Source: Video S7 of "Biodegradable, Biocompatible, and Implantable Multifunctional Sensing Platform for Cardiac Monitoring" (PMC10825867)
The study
The authors build a degradable sensor array (pressure, pH, lactate, volatile compounds) meant for implantation on the heart, and test it ex vivo on a 3D-printed silicone heart and on 3D-printed patches of living cardiac cells.

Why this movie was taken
It documents the cellularized patch itself. Human induced pluripotent stem cells, derived from omental stromal cells, were differentiated into cardiomyocytes, mixed into a hydrogel of decellularized omentum matrix (50 million cells per mL) and printed; a gelatin ink was printed in the middle layer to form the patch's vessels. The patch was then kept in culture medium; its exact age here is not stated. The frames are greyscale and look like transmitted light, with no fluorescent marker mentioned. Single panel, 100 frames, no clock or scale bar; frame interval not given. The dark rod-like and curved objects are not identified.

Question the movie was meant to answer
Does the printed tissue show any activity of its own in culture, and if so, where in the patch and with what timing?

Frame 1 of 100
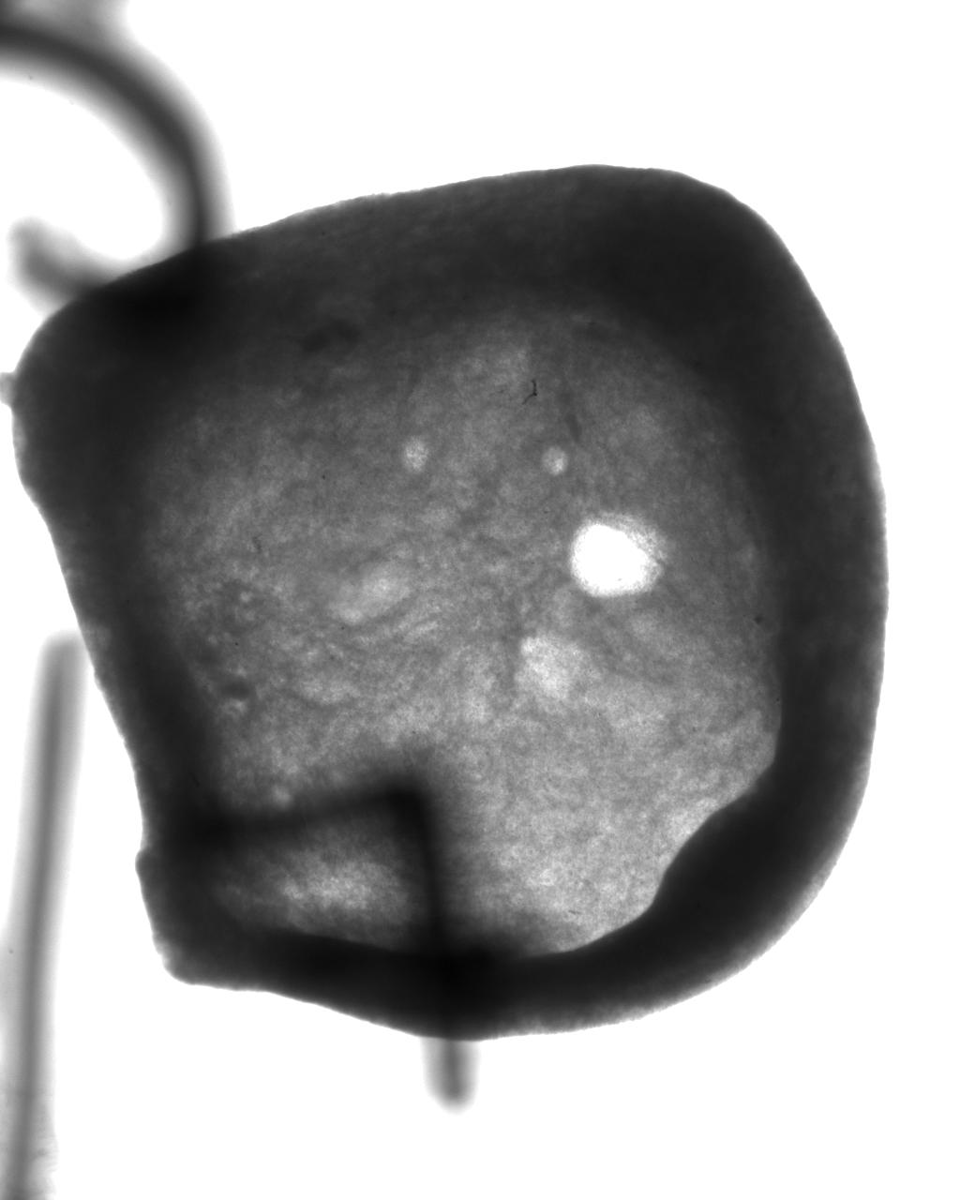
The patch is an engineered piece of human heart muscle: cardiomyocytes derived from induced pluripotent stem cells, packed in a hydrogel of decellularized omentum. Such cells are usually immature and, in other preparations, fire without a pacemaker, because their membrane drifts to threshold by itself. Each action potential lets in calcium, the sarcoplasmic reticulum releases more, and myosin pulls on actin until calcium is pumped away. Gap junctions can pass the excitation between neighbours, and the matrix carries the force. The movie therefore tests whether the printed cells pull at all, and whether they do so as scattered islands or as one coupled sheet.

The tissue is now a cohesive body with a smooth, rounded margin. Its broad rim blocks most of the light, so it is thicker or denser than the mottled centre; cells compacting the gel, or a curled edge, could explain this, but one frame cannot separate them. Light passes freely through one round gap in the centre, perhaps a pore or a channel left by the gelatin ink. Individual cells and sarcomeres are not resolved, and a still image cannot show whether the muscle is relaxed or contracting. Displacement of the inner rim and central texture will be the readout; the blurred rods, perhaps a holder, may restrain it locally.

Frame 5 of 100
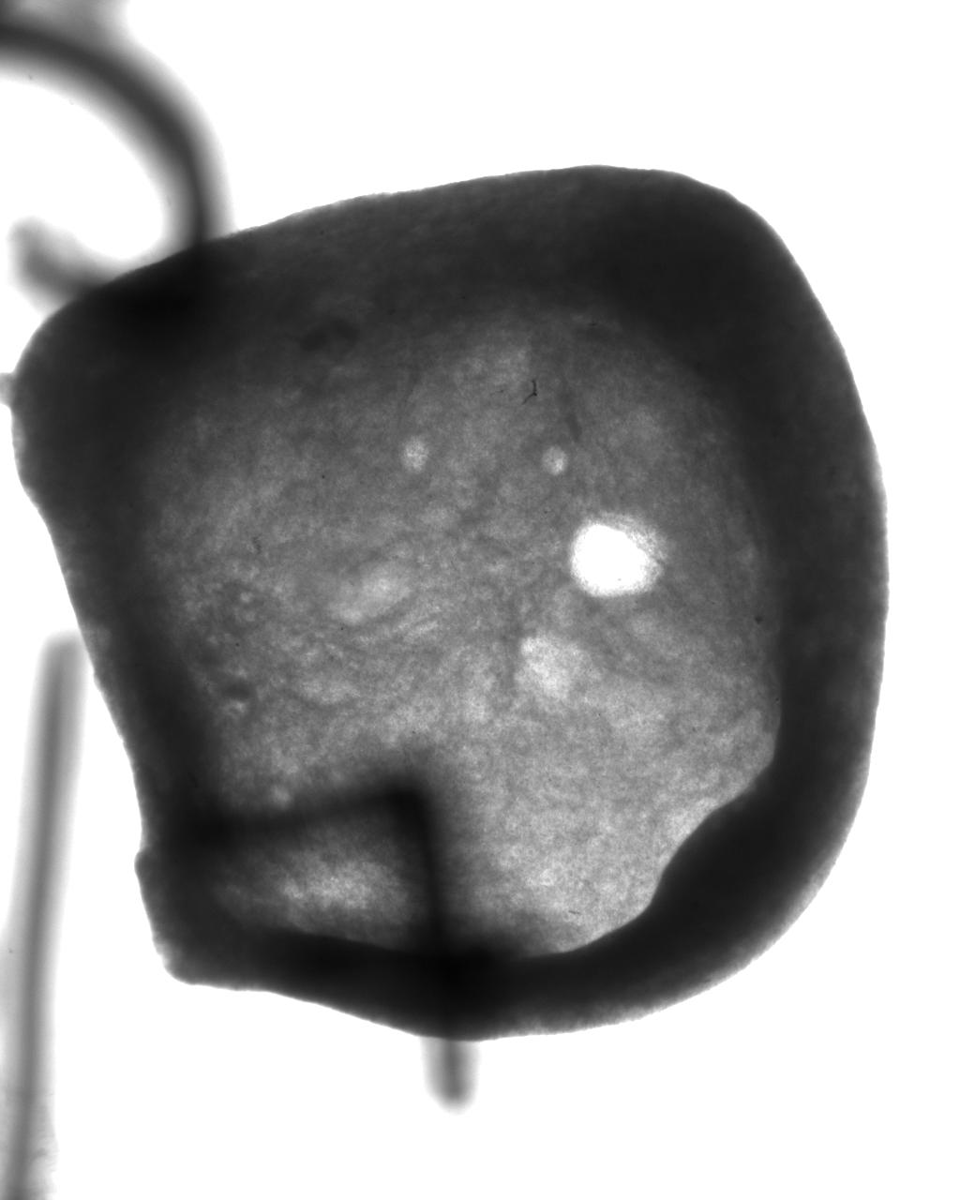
The patch is already pulling. Over these five frames the inner edge of the rim's bulge moves steadily toward the thin central sheet, by about 0.2% of the patch's width, while the corner by the angled rod swings outward. The blurred rods do not move, and neighbouring parts of the rim travel in different directions, so this is the tissue deforming and not the whole patch or the stage drifting. The most likely engine is cardiomyocytes in or near the rim shortening as calcium lets myosin pull on actin, although local stretch by a neighbour could also carry an edge along.

The opposite motion of the bulge and the corner means the rim is not squeezing everywhere at once. The round gap keeps its size, so the central sheet is not visibly contracting with it. One stroke cannot show a rhythm; a return to the starting position would mark this as a beat.

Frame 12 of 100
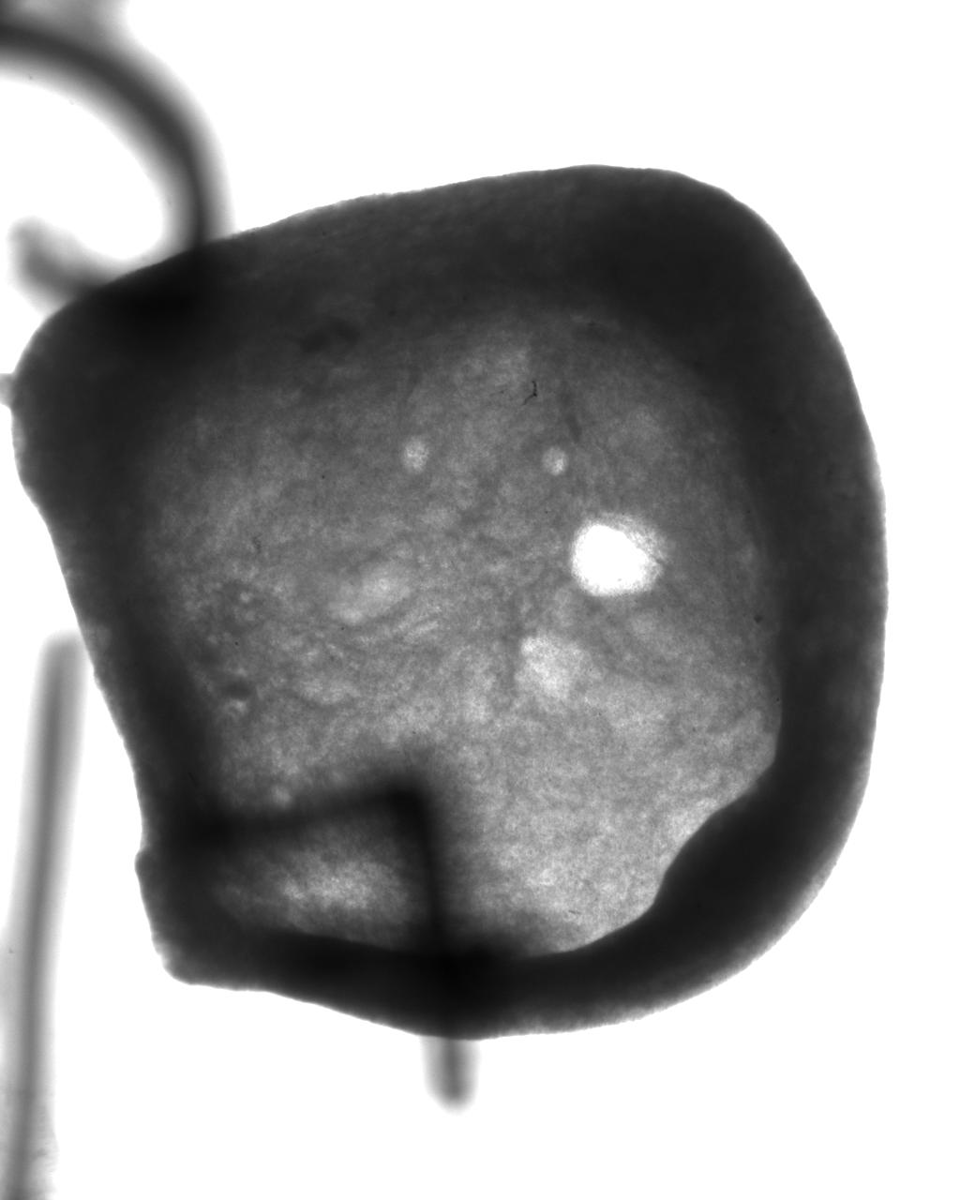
The rim completes its first visible swing, and the central sheet then contracts on its own account. The bulge moves back out from the sheet, past its position in frame 1, while the corner by the angled rod reaches its outermost point near frame 8 and turns inward. Pull and return along the same path are what a beat of the cardiomyocytes would give: tension as calcium rises, then recoil of the matrix as calcium is pumped away.

From about frame 9 the round gap begins to narrow from nearly all sides. Its margin draws in while the rim's bulge moves outward, so the two are not one common translation. Tissue around the gap is shrinking toward it, probably because cells in the thin sheet have fired, though tension around the free edge of the hole could also be set by the rim.

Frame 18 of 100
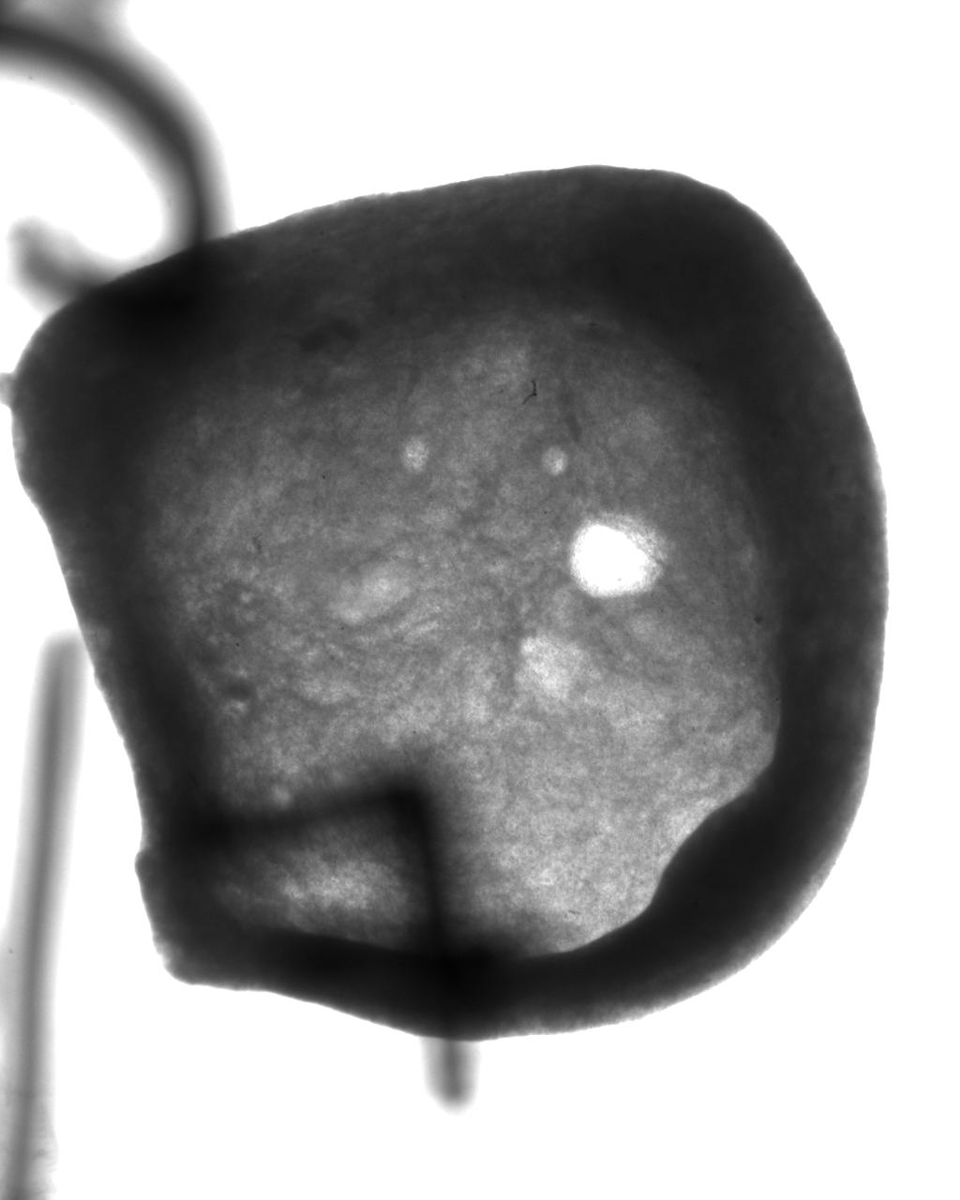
The rim starts a second beat while the central sheet relaxes from its first. The bulge turns near frame 12 to 13 and moves in again toward the sheet, repeating its opening stroke, and the corner by the angled rod draws in to about frame 15 before swinging back out. The repeat makes a spontaneous rhythm, and not a single settling movement, the natural reading.

The round gap is smallest at frame 13, having lost about 3% of its area, and has almost reopened by frame 18. This closing and reopening is the sheet's contraction and recoil, seen best at its free edge; the pale spot below the gap barely moves, so the displacement is small and local. The rim and centre are therefore both active but do not reach their extremes together.

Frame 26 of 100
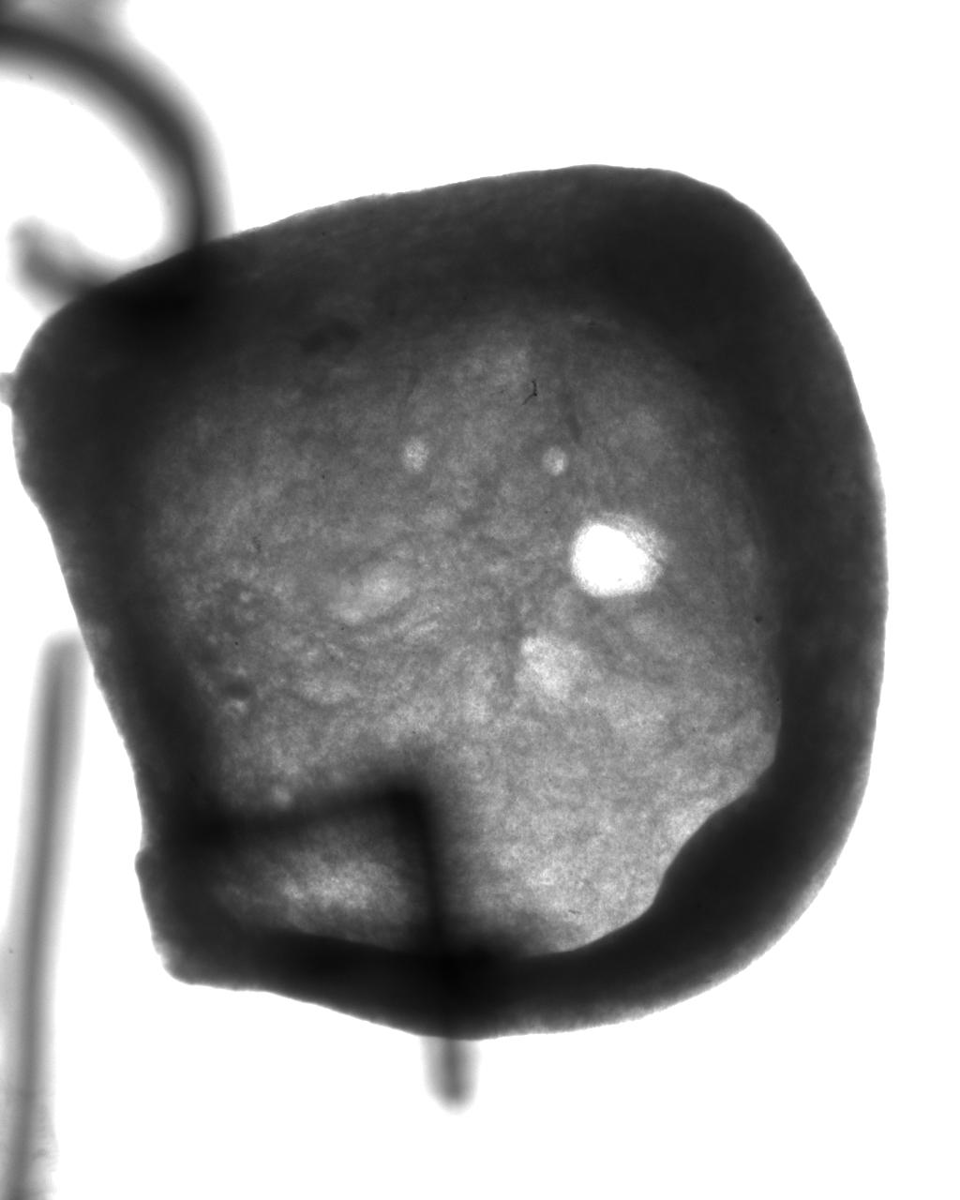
The rim now shows a regular beat. Its bulge reaches the sheet-side extreme at frame 19, about 14 frames after the first at frame 5, and is back out by frame 26, again about 14 frames after the last outward extreme. The corner by the angled rod swings out and in over the same stretch, reaching its outermost point near frame 21 to 22. Cells that fire at equal intervals without a stimulus in the scene are most simply pacing themselves, or being re-excited by a wave travelling through coupled neighbours.

The corner and the bulge keep the same time lag from one cycle to the next, as linked parts of one tissue would. The round gap stays fully open until about frame 24 and only then begins to narrow again, so the central sheet has a clear rest between contractions while the rim keeps moving.

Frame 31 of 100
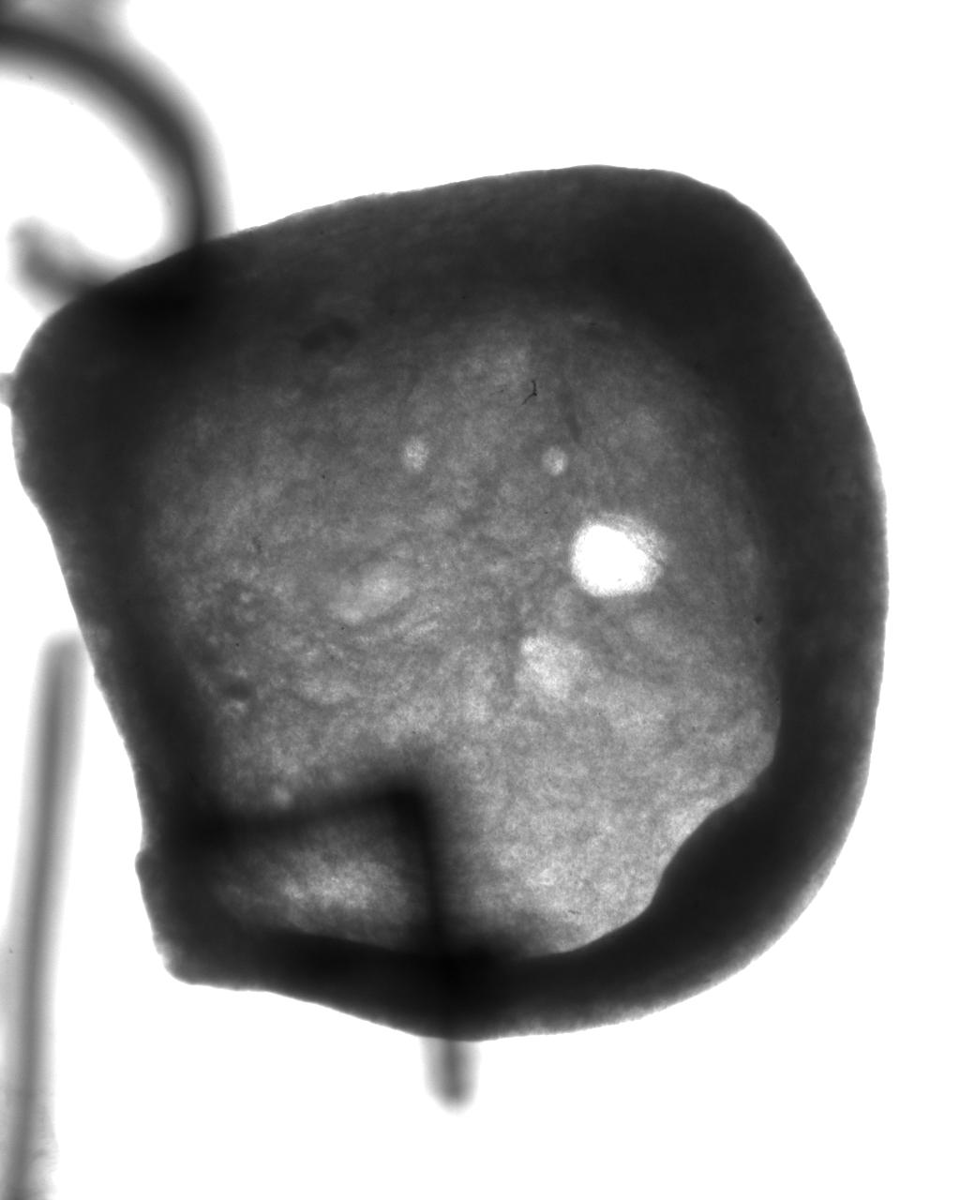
The rim and the central sheet contract again, but with a changed delay between them. The rim's bulge moves in toward the sheet on schedule, nearing its inward extreme at frame 31. The corner by the angled rod is innermost near frame 29 and is already turning back out, so the two parts keep their usual offset.

The round gap is smallest near frame 30, about 2% below its open area. That is roughly 16 to 17 frames after its first closure, longer than the rim's interval of 13 to 14, so the centre now contracts later relative to the rim than it did before. A slower pacemaker in the sheet would do this, and so would excitation that spreads in from the rim and meets cells not yet recovered. Movement alone cannot yet tell these apart.

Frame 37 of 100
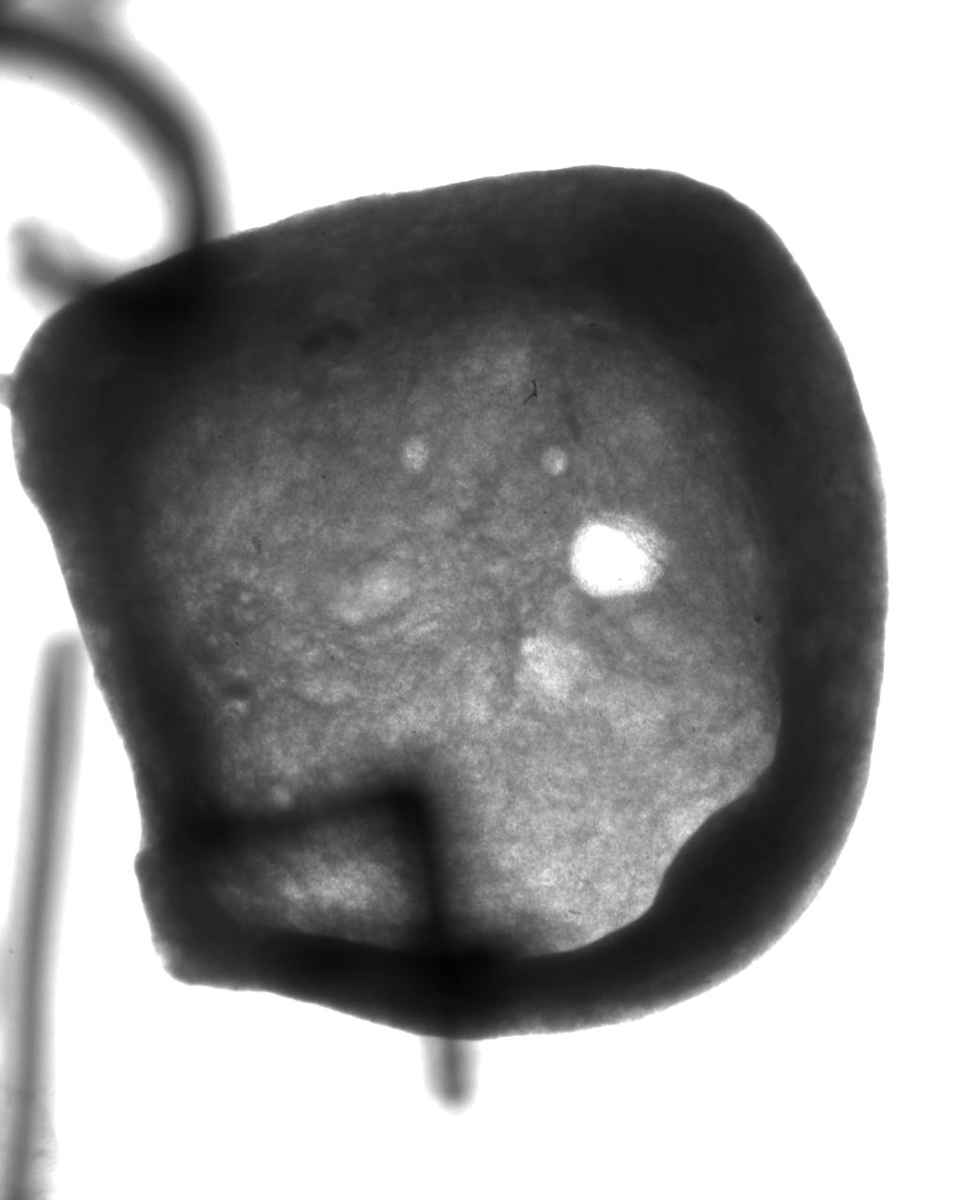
The rim passes through another full turn of its beat while the central sheet relaxes. The bulge reaches its sheet-side extreme at frame 32, 13 frames after the previous one, and has moved well back out by frame 37. The corner by the angled rod swings outward to about frame 35 to 36. The outer margin beside the bulge follows the bulge's inner edge with nearly the same timing, so that stretch of rim moves as a block and is not simply thinning and thickening.

A block that is carried back and forth tells us that neighbouring muscle is doing some of the pulling. The round gap reopens nearly to its resting size by frame 37, which completes the sheet's second contraction. The fine texture in the middle of the sheet hardly shifts, so most of the rim's movement is taken up by the intervening gel.

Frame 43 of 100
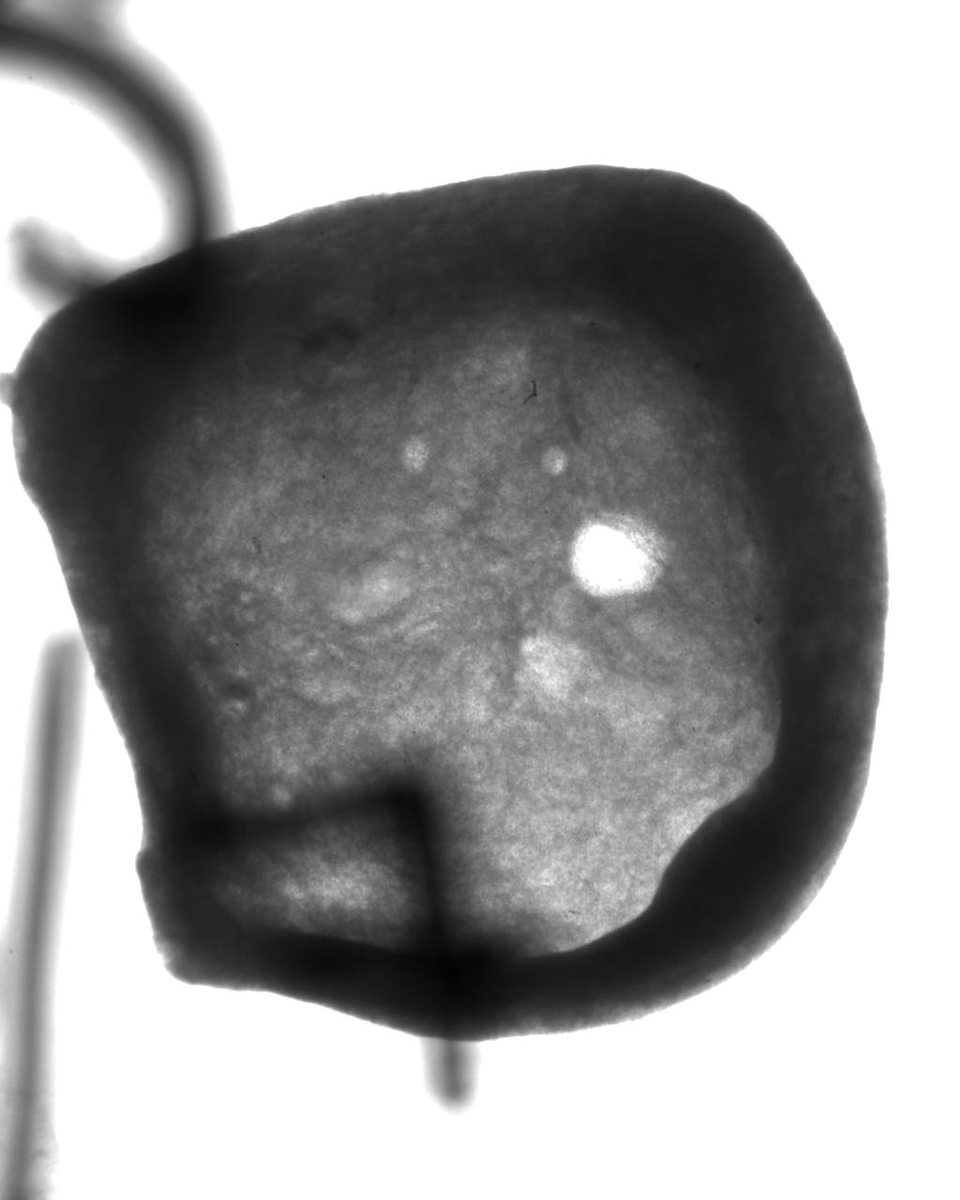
The patch keeps beating, and the central sheet begins its third contraction. The rim's bulge reaches its outward extreme at about frame 40 and starts back toward the sheet. The corner by the angled rod moves the other way through most of this stretch, drawing in to its innermost point near frame 42. These swings match earlier cycles in size, so the rim's cells show no sign of tiring.

From about frame 40 the round gap narrows again on nearly all sides. The angled rod stays still while the gel and rim around it move, so if it is part of a holder it may give the muscle something to pull against. The small dark spot in the sheet near the adjoining rim shifts by about 0.1% of the patch's width each beat, which shows that force reaches the edge of the sheet but fades toward its middle.

